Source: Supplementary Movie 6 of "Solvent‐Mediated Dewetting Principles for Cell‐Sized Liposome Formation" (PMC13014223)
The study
The authors make cell-sized liposomes from microfluidic double emulsions (water in a thin lipid-containing oil shell, in water). The shell is DOPC lipid in hexanol and paraffin oil. As hexanol leaves, the oil gathers into a pocket on the side of a lipid-bilayer liposome, giving a partially dewetted liposome. They study what controls this process. No living cells are filmed.

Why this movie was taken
To test the adhesion between oil pocket and liposome after solvent removal. A near-infrared optical tweezer holds the oil pocket, which has a higher refractive index than the medium; the liposome itself is not trapped. Moving the sample stage makes fluid flow past and drags on the liposome. Greyscale microscopy, apparently transmitted light with no fluorescence. The left panel is a title card, the right panel the recording. Chevrons mark the flow direction; text overlays name the structures. For these experiments liposomes were about 8–15 µm and oil droplets about 5 µm. Scale bar 5 µm; no clock is printed and the frame interval is not stated.

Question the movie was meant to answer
How do the liposome and the trapped oil pocket respond to drag from the flow?

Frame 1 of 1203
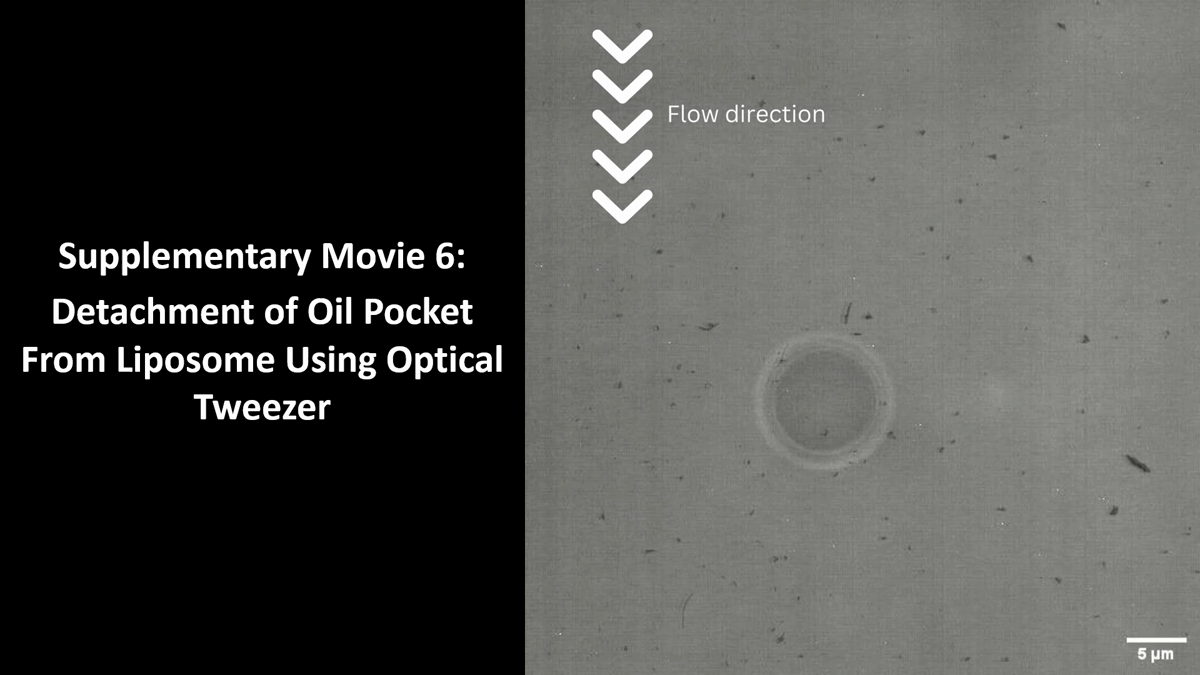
The system is a synthetic, cell-sized vesicle: a DOPC bilayer enclosing water, carrying a pocket of leftover oil. In the parent double emulsion, lipid monolayers coat both faces of a thin oil shell. As hexanol leaves, the balance of interfacial tensions favours the two monolayers zipping into a bilayer, which expels the remaining oil, mostly paraffin, to one side. The pocket is probably still lipid-coated, its monolayers continuous with the bilayer leaflets at the contact line. Whether it stays attached should depend on the adhesion remaining there.

The experiment pits two forces against that junction. The tweezer grips only the high-index oil, while flow drags on the untrapped liposome, so any load on the liposome must pass through the attachment. The title announces detachment, but this frame shows none.

The obvious round body, about 11–12 µm across its out-of-focus halo, refracts strongly and is probably the oil. A wider, barely visible halo surrounds it, extending further on the downstream side, as expected if the low-contrast, water-filled liposome lies above or below the oil along the viewing axis. Blur makes the oil's size approximate. One still cannot show whether flow or trapping has begun.

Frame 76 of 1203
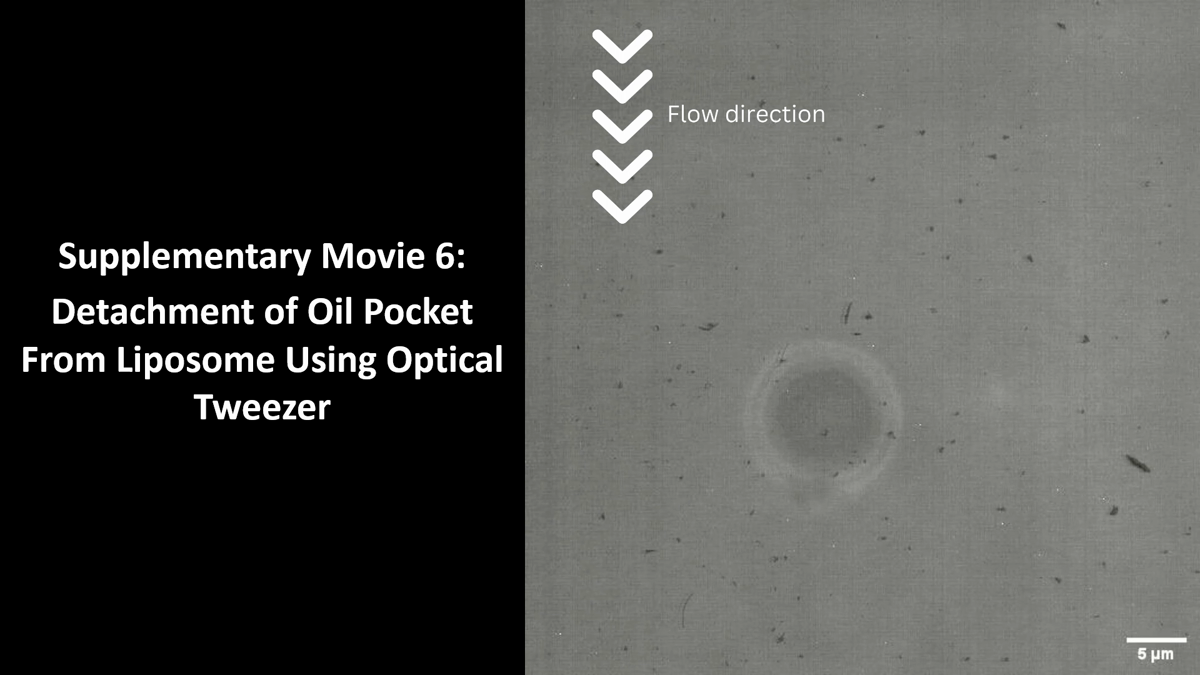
Flow swings the untrapped liposome out from behind the trapped oil, so the assembly turns from stacked along the viewing axis to lying side by side along the flow. It holds still for the first third of the interval. Then a very faint disc, about 12 µm across its dark interior, slides more than 10 µm downstream and comes to lie just beyond the oil. Its low contrast and round outline fit a water-filled bilayer vesicle much better than oil.

The oil droplet shifts only about 1–1.5 µm downstream over the same frames, as expected if the trap holds it and the liposome, taking the drag, pulls on it. Its halo widens and blurs as it moves, which more likely reflects a shift along the viewing axis than swelling.

The oil's downstream rim opens where the two bodies meet, and a small dark patch emerges there. It sits on the liposome's near pole, so it is probably lipid or residual oil at the attachment site. The specks stay fixed, probably on the optics, so they cannot report flow. No detachment is visible.

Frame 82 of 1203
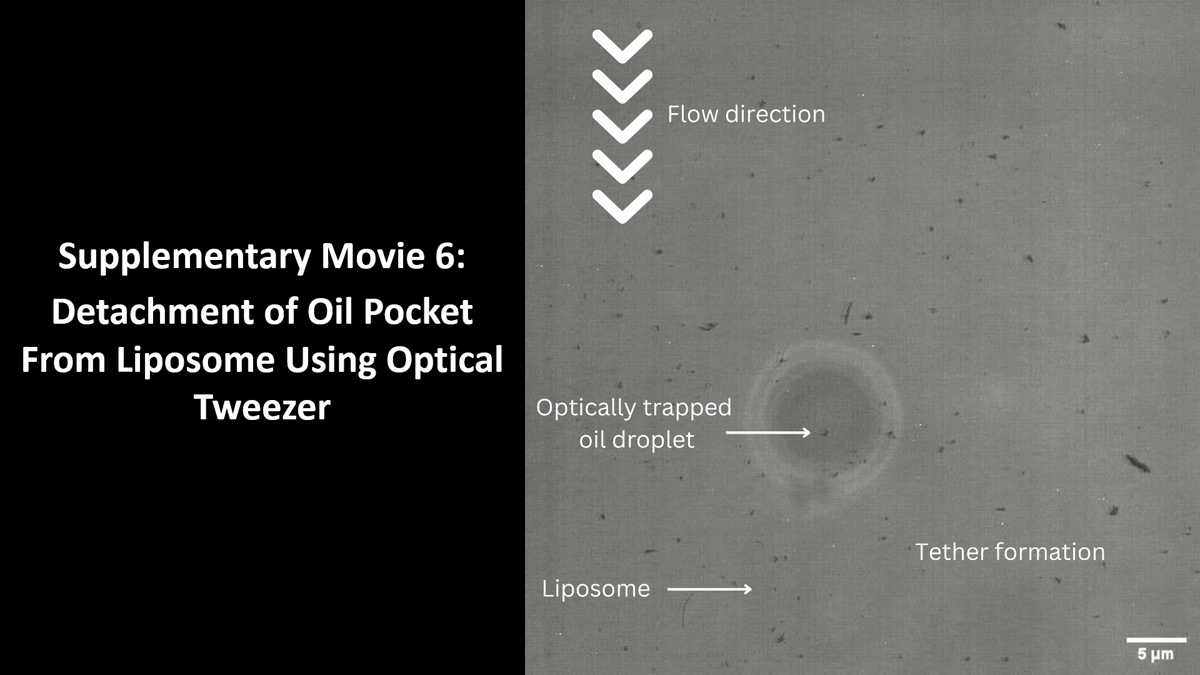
The assembly holds still over this brief interval: the trapped oil, the faint liposome downstream of it and the dark patch at their junction keep their positions and shapes, so drag is balanced by the trap through an attachment that is not visibly yielding.

The new labels support this reading. One places the trapped oil droplet within the large round body. The liposome label points to the edge of the faint disc, which is easy to miss because water inside and out gives a thin bilayer little contrast. The oil's dark centre, about 9 µm across, is larger than the roughly 5 µm reported for these droplets, and defocus makes its true size uncertain.

"Tether formation" is also announced, but I see no strand. In other vesicles, a pulling force of roughly ten piconewtons can draw lipid from the membrane into a narrow tube. If that happens here, the oil and liposome could separate while staying connected by lipid, so separation alone would not prove complete detachment.

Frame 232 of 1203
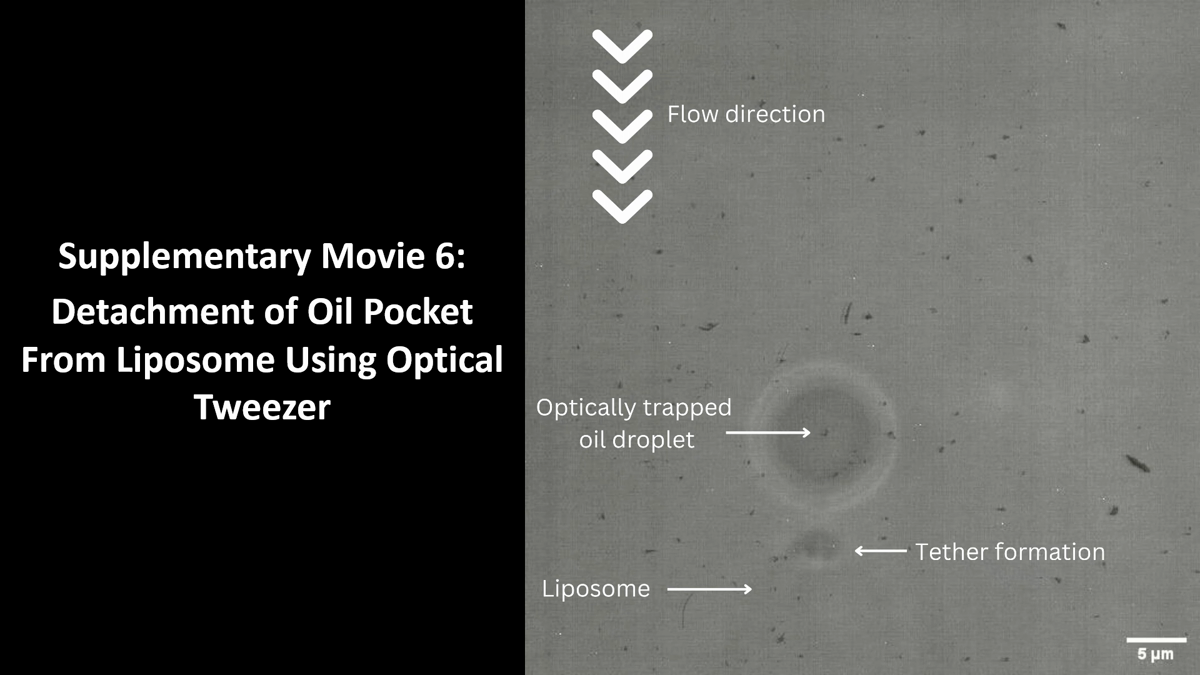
The junction between the trapped oil and the liposome gives way slowly, drawn out by drag rather than snapping. The dark patch on the liposome's near pole darkens, clears the oil's rim and moves about 2.5 µm further from the oil, fastest near the end, and the faint liposome disc moves downstream with it. The oil's rim then closes into a complete ring, so the broad contact is gone.

The oil itself is pulled about 1.6 µm downstream against the spring-like trap. The liposome creeps at only a small fraction of a micrometre per ten frames for most of the interval while the oil is displaced steadily, which suggests that something still holds the liposome back and passes its load to the trap. That is what extrusion of a lipid tether would do.

The patch, roughly 4–5 µm wide, travels as part of the liposome's pole, so it probably marks the former attachment site, with extra lipid or oil left there. No strand is resolved across the gap. Lipid nanotubes are typically around 100 nm wide or less, so a connection could persist unseen, and complete detachment is not shown.

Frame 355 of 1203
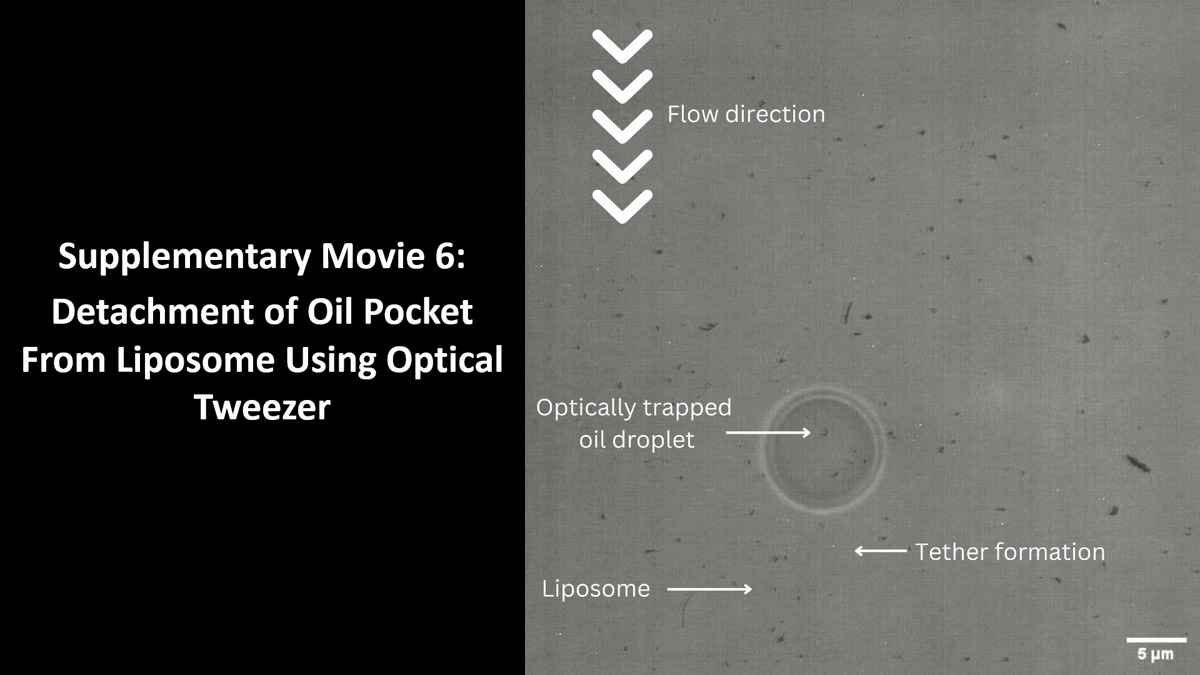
The liposome is carried off downstream while a thin connection to the oil probably remains. The dark patch on its near pole speeds up, travels at least 10 µm and passes out of view with the faint vesicle, leaving the oil's near surface more than 13 µm behind the patch.

Two small dark beads, each about 1 µm or less, appear on the axis between them. One rides just behind the liposome's patch. The other leaves the oil's downstream surface, moves out almost 3 µm, and near the end slides back to the oil against the flow. Loose debris would not reverse this way while the oil stays displaced, so the beads are probably lipid or oil collected on a strand too thin to resolve. The returning bead could mean that the strand near the oil is retracting or being redistributed.

The oil moves about 1 µm further downstream as the liposome speeds up, then holds there, with drag and any tether load balanced by the trap. It shows no upstream recoil. Its halo narrows to a thin, round rim about 10 µm across, so it has moved into focus rather than shrunk.

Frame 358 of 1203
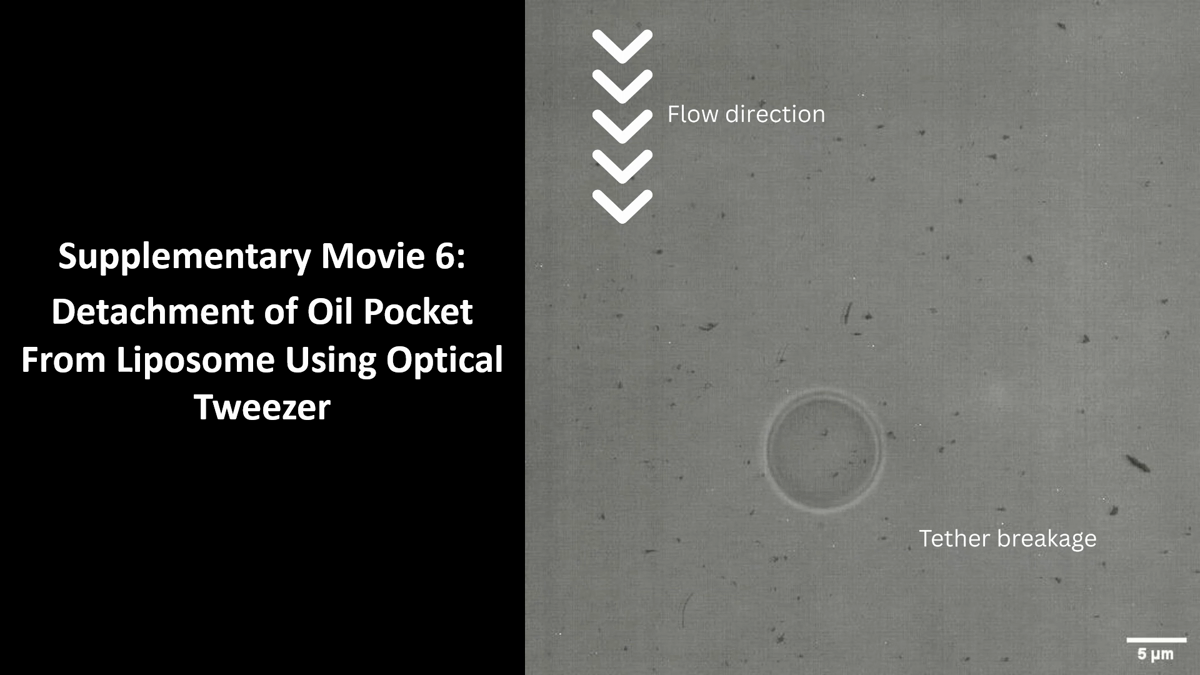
The trapped oil holds its displaced position and round shape over these few frames, so it shows no mechanical response to a break. The authors' label now announces tether breakage just after the liposome left view and a small bead drew back to the oil. That bead sits still just off the oil's downstream surface, so it is not being swept away, and is probably still attached.

If a lipid tube broke at this moment, its ends would probably retract into the parent membranes and reseal, too thin to resolve here. Losing that pull should let the trapped oil spring slightly upstream. No recoil is visible, so the oil is still loaded, by drag on itself, by a surviving strand, or by both. The label may therefore mark the start of a phase rather than the instant of rupture, or the load carried by the tether may have been too small to displace the oil measurably.

The oil's roughly 10 µm width is about twice the size reported for these droplets, but its strong refraction and the departure of a separate faint vesicle support the authors' identification.

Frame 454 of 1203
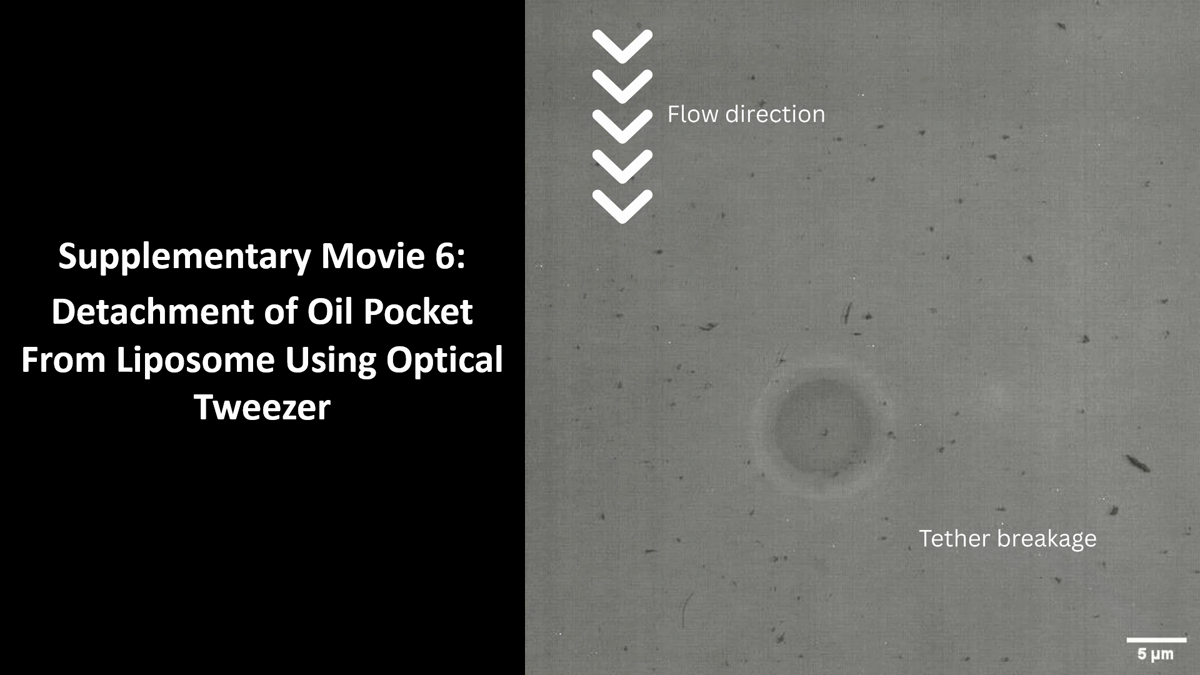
The trapped oil abruptly loses part of its load and springs back, and this is the best candidate for tether rupture visible so far. It stays displaced until just after frame 430, then jumps about 1.2 µm upstream within three frames and settles by a further 0.5–0.6 µm over the next 20 or so.

Right after the jump, a small dark bead enters from downstream, on the same axis as the departed liposome, about 15 µm from the oil's centre. It moves toward the oil against the marked flow, quickly at first and then more slowly, and is about 11 µm away at the end. A tube that snapped near its far end and was retracting would behave like this, with the bead as lipid or oil collected on it. A fall in flow that let an intact, stretched tether pull back is the main alternative, because the liposome is out of view.

The breakage label has been on screen since before this event, so it may cover the whole phase. The oil has not returned fully, so drag on the oil itself probably continues. Its rim broadens as it recoils, showing that its height in the trap changes too.

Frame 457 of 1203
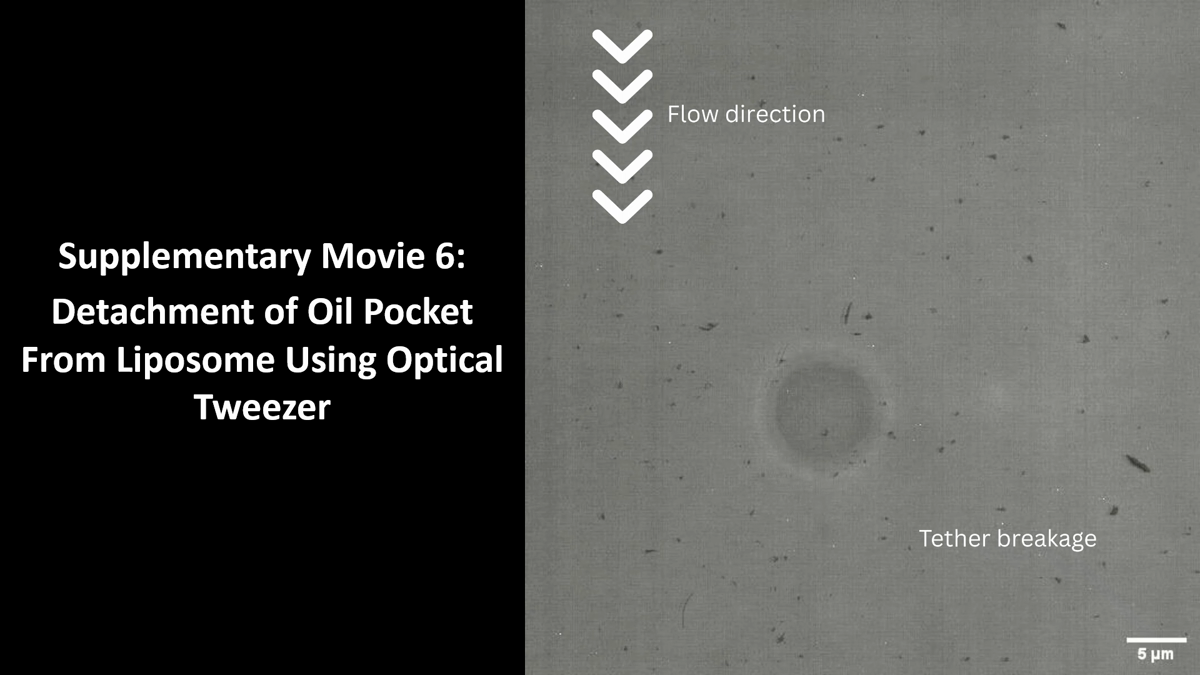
The trapped oil sheds most of its remaining load, moving upstream by about 1.4 µm within three frames. The earlier step was therefore only a partial release. The two together cover about 3.5 µm and bring the oil within roughly 1 µm of where it began.

In a simple elastic trap, a body this size should settle within milliseconds to tens of milliseconds of a change in load, so a second step suggests that the load itself changed again. The stage probably slowed or stopped, removing drag on the oil, though the operator moving the trap could look similar.

The small bead downstream follows, moving nearly 3 µm toward the oil in the same frames and so closing part of the gap even as the oil retreats. It had almost stalled just before, so its renewed retraction fits weaker opposing flow: a tether remnant still joined to the oil would be drawn in faster once drag falls. The liposome itself does not reappear, so the bead does not show what happened at the far end.

The oil ends as round as before, and its halo weakens slightly, perhaps reflecting a small axial shift.

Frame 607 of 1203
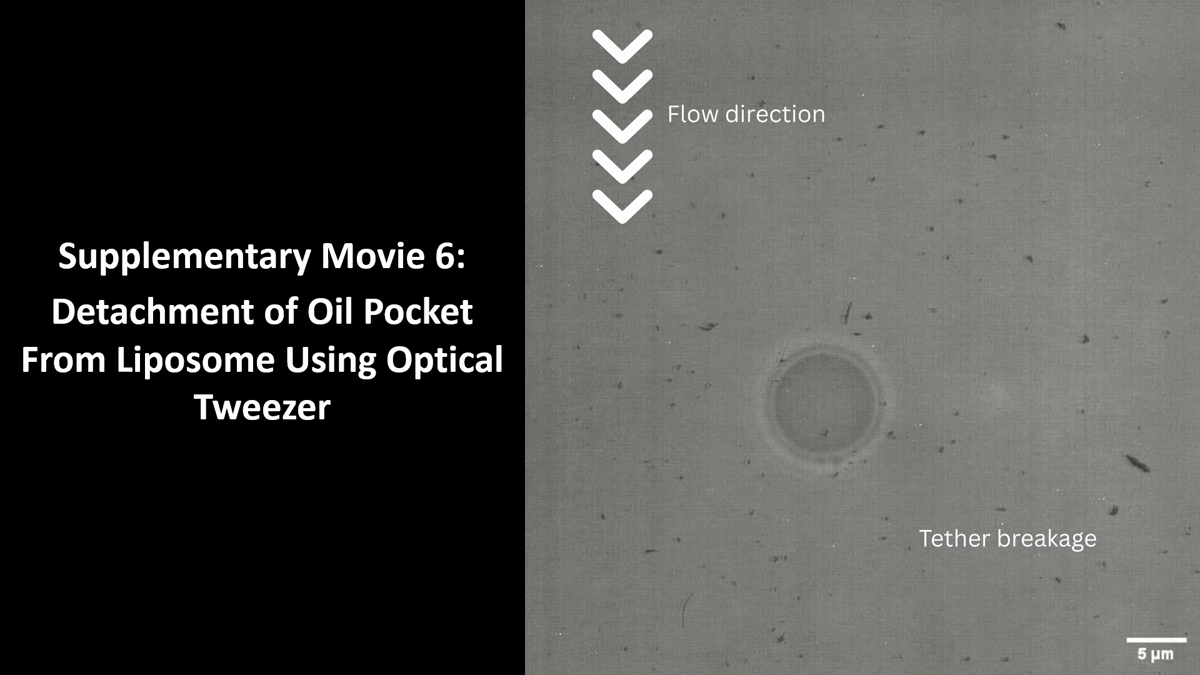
The trapped oil completes its recovery and takes up the tether remnant, then rests in a steady balance of forces. It creeps upstream by roughly another 0.7 µm early in the interval, returning to within about 0.3 µm of its starting position, then holds position and focus. The unloaded trap position is therefore probably close to where the oil began.

The bead reaches the oil's downstream rim within a few frames, and two tiny nubs then stay on that rim. They fit the two beads seen on the tether axis, the first having docked earlier. Retraction onto the oil is what surface tension should do to a lipid strand attached at one end, and a fluid, lipid-coated interface can absorb it. The strand itself is never resolved, so this remains an inference from the beads.

The steady hold suggests that drag is now low or constant. It does not by itself prove trapping, because a large body touching a surface would also stay still, although the preceding elastic return argues for it. The oil remains round, with no sign of shrinkage. The liposome does not return from downstream, consistent with separation but not independent proof.

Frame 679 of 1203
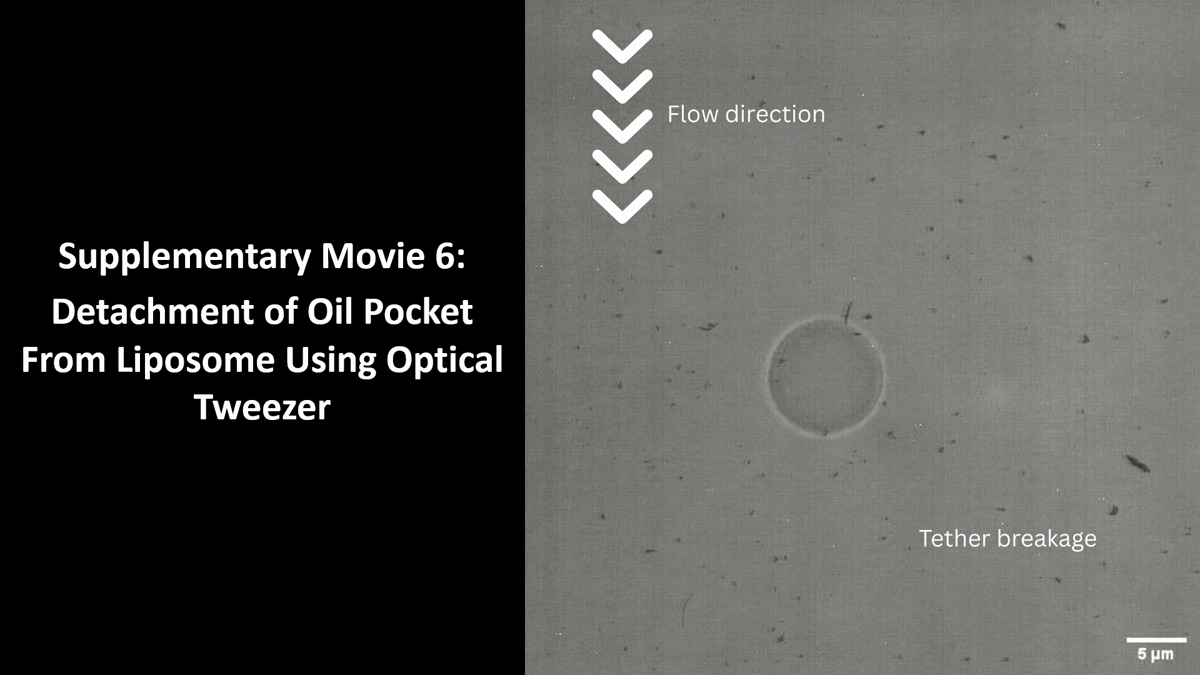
The trapped oil is now being driven past its rest position, not relaxing toward it. It barely drifts at first, then moves upstream with increasing speed, covering roughly 2.2 µm, and ends about 2 µm beyond where it started. An overdamped trap cannot overshoot this way by itself, so the stage motion, and hence the drag, has probably reversed despite the unchanged chevrons; a moved trap would look similar.

As it moves, its broad halo collapses into the thin rim seen earlier when it was displaced downstream. Displacement either way thus goes with a similar focal shift, consistent with sideways drag also letting the oil shift along the trap's axis, though refocusing cannot be excluded.

In focus it again measures about 10 µm, with no measurable size change. No liposome or strand is visible beside it, which fits separation. Its interior looks much like the medium when in focus, which is expected even of a refractive droplet: transparent oil shows contrast mainly at its edge and when out of focus.

